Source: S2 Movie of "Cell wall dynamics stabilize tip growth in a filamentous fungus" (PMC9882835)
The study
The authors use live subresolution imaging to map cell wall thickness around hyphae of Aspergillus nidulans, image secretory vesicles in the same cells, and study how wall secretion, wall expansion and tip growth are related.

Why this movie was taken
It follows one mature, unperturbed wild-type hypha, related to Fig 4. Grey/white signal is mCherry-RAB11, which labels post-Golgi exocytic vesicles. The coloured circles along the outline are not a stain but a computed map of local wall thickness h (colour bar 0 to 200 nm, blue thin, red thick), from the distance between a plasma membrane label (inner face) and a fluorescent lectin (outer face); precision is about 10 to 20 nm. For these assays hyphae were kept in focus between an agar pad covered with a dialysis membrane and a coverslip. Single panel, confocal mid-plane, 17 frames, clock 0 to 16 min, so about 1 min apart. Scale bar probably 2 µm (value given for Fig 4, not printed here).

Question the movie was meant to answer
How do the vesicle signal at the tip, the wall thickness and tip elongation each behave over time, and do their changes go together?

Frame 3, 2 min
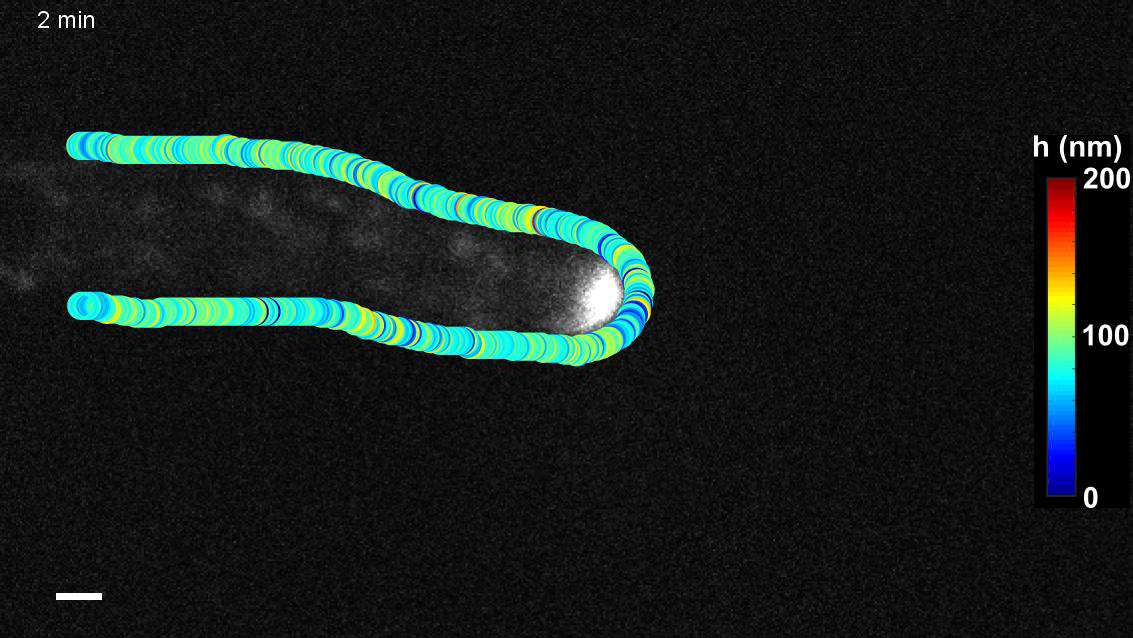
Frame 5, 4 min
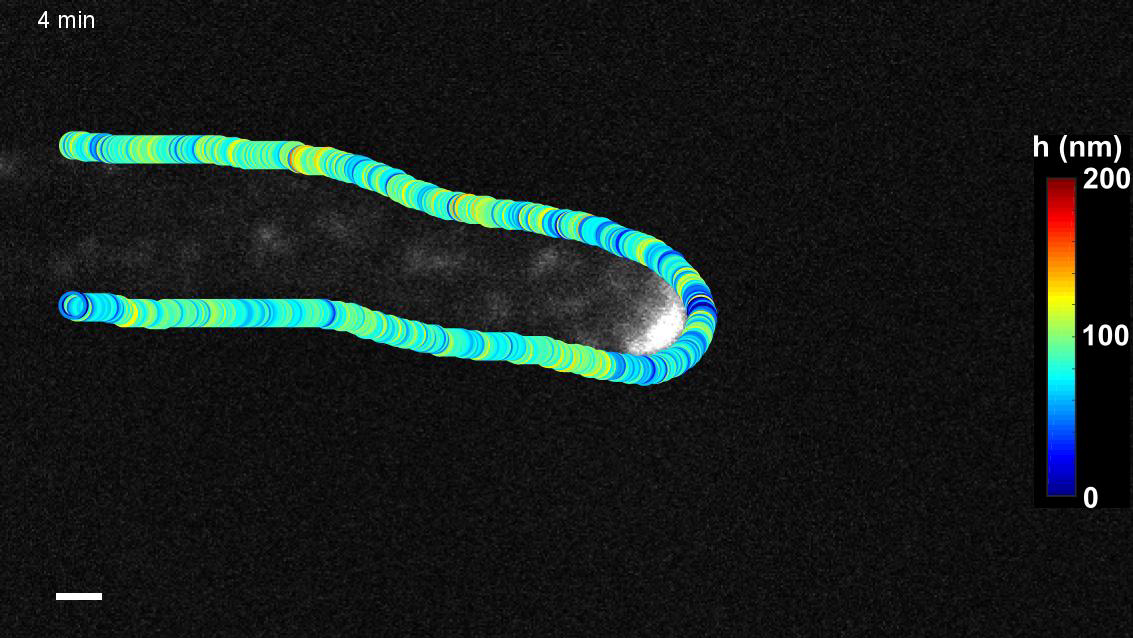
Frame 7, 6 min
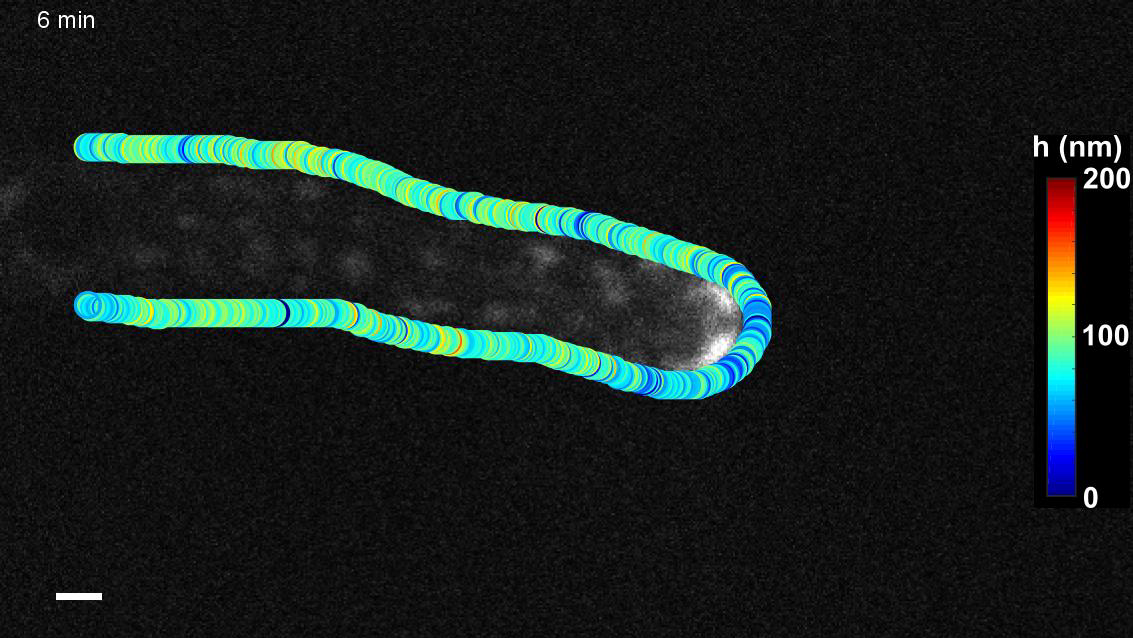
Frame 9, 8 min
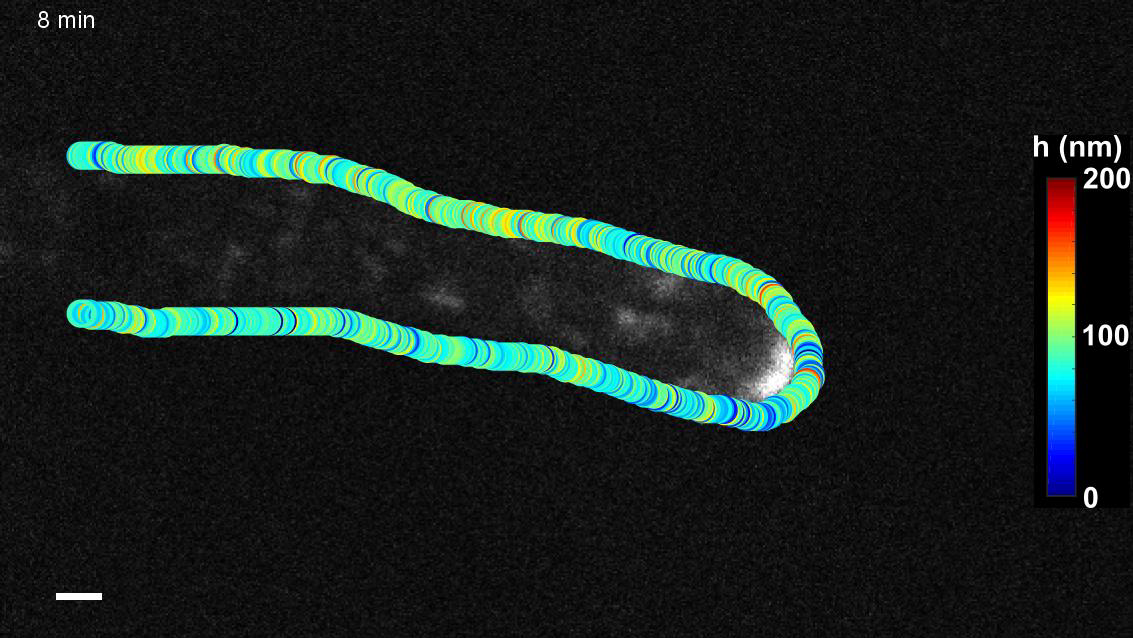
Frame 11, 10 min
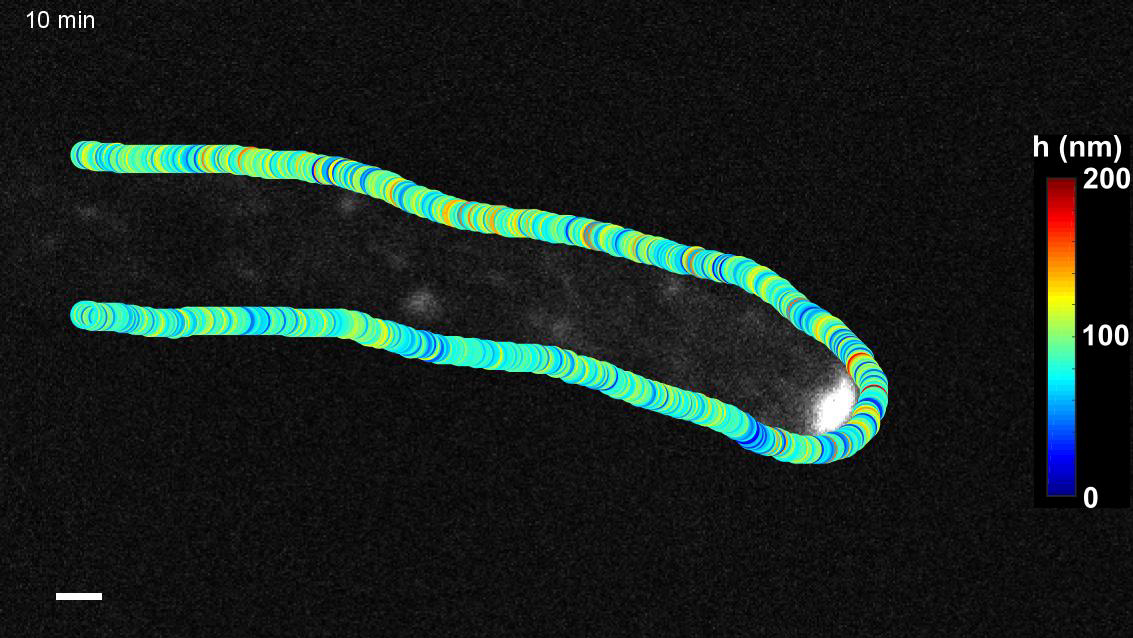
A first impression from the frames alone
Apical wall thins before the vesicle cap dims and recovers while the cap is still weak. Frames: the dome map shifts toward thin readings at 4 to 6 min (about 65 to 70 nm against about 82 nm at 3 min) while the shaft stays near 85 to 89 nm. Cap signal is undiminished at 4 and 5 min and falls by about a third only at 6 min. The wall is back above 80 nm at 7 to 8 min with the cap still low. Inference: visible pool size is not a read-out of wall delivery. The order would fit a feedback in which thin, stretched wall raises fusion rate, draining the pool while rebuilding the wall. If stretch outran supply first, the cap loss is a response rather than a cause. The later 15 min episode, when both fell in the same minute, does not show this lead.

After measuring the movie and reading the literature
Wall-thinning lead is one dip, already plotted
In one growing fungal tip the wall read about 15 nm thinner for three minutes around a passing loss of its vesicle cap, but the paper already plots what is evidently this hypha and finds no such lead across ten, and the tip was slowing rather than over-stretching.

The first reader saw the dome wall read thin at 4 to 6 min, before the RAB11 vesicle cap dimmed, and proposed that thin, stretched wall drains the vesicle pool. That cause cannot be tested here: there is one hypha, one focal plane and no fusion marker.

The thin reading is on the displayed map. The dome falls from 83 nm at 3 min to 69, 72 and 67, and is 80 nm at 7 min, with the shaft at 87 to 90 nm. Dome readings vary more than equal shaft windows (SD 6.5 against 3.6 nm), so this is more than shaft-level noise. Yet of four low spells, at most two come before a cap dip, and only one as a sustained thinning.

The cap half is weaker. The display is clipped until 5 min, and the clipped area was already shrinking, from 987 px at 1 min to 346 px at 5 min. In the authors' values, plotted in Fig 4B for what is evidently this hypha, the cap falls from 5 min and bottoms at 7 min. The lead shrinks to one frame.

The stretch idea conflicts with a third trace. Tip speed falls from 4 min and is lowest around 5 to 6 min, in Fig 4B and in my drift-corrected tracking. Expansion was slowing while the wall read thin. I do not claim that slowing firmly leads the cap: Fig 4B speeds give r 0.84 at 2 min, but my unsmoothed speeds give at most 0.65 at 1 min, p 0.13.

One result favours the reader. My dome thickness correlates with the cap two minutes later (r 0.78), and with the 5-9 min cap values removed it is still 0.61 on ten pairs. The authors' tip thickness for the same hypha shows no such lead (r 0.23 at most), so the result depends on how the tip is measured. I cannot exclude it in this cell.

At 6 min the cap is in two lobes under a slightly blunter dome; it re-forms and the tip heads about 14 degrees more steeply for some minutes. I infer one slowing and re-aiming, resembling the obstacle experiments described in the rebuttal. The 15 min dip shows no two lobes.

The paper's cross-correlation over ten time lapses is near zero for thickness leading vesicles by 1 to 3 min, and its text says so. None of five other movies opened can test the lead.

Verdict: the dip is seen, the lead is about one minute in one cell and partly a display effect, its proposed cause is unsupported, and the traces and the null test are already published.

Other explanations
1. First reader's feedback (stretch outruns supply, thin wall raises fusion, cap drains): about 5%. Against: the tip slows from 4 to 6 min; more fusion should rebuild the wall, yet it reads thin for 3 min; population null. For: the wall reading recovers while the cap is low; the dome lead of r 0.78 in this cell. Fusion not imaged.

2. Delivery falls first, so wall thins and growth slows, and the cap falls later: about 15%. For: thinning during slowing needs less supply if h is real (mass-balance inference); the dome lead partly survives removal of the episode (0.61). Against: h near its 10-20 nm precision, the authors' h shows no lead, null over 10 time lapses, no fusion marker.

3. Falling strain rate lowers vesicle supply, as in the authors' model: a possible mechanism for the best explanation, not separate from it. For: weak positive S4A values (0.1 to 0.25) with growth first. Against: most error bars include zero; my unsmoothed speeds give p 0.13; the low speed at 18 min in Fig 4B has no cap loss after it.

4. Focus shift or tilt of the tip: about 15%. For: one plane, no z-stack, thickness rests on sub-100 nm separation. Against: shaft steady at 87 to 90 nm and the cap is redistributed, not just blurred.

5. Bleaching: cannot explain a cap that recovers at 9 to 11 min; cytoplasm fades slowly from 17 to 10.

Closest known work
PMC9882835 (source, opened) is the nearest: same hypha and same three traces, with the lead-lag test over 10 time lapses. What is left as new is only a verbal description of one episode, with the two-lobed cap at 6 min and the turn.
PMC12704382 (opened in passages): Botrytis apical vesicle signal fluctuates with 31-65 s periods, z-stack controls argue against focus, cap roundness correlates with elongation rate; no wall thickness, and far faster than 1 min sampling.
PMC5371762 (abstract only): lily pollen tubes, secretion anticipates growth; different organism.
PMC5698331 (abstract only): exocytosis and wall mechanics in pollen tube steering.
Recalled, not opened: calcium-pulse stepwise growth in A. nidulans and wall-strain homeostasis in fission yeast; searches did not return them.

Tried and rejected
Speed as a firm leader of the cap: rejected, since my unsmoothed speeds give p 0.13 and the lead is carried by the 4-6 min points. Thickness as a regular leader: not established; present in my dome window, absent in the authors' tip thickness. Window sensitivity (15 to 110 px, mean and median): 2 min lag r 0.51 to 0.82, yet agreement with the authors' tip thickness only 0.36 to 0.55; at 9 min theirs is about 56 nm, mine about 85. S1 thickness against tip speed: r -0.06, -0.47, 0.02, crude tracking. 'Two lobes' as a feature of every cap dip: seen at 6 min only, not at 15 min.

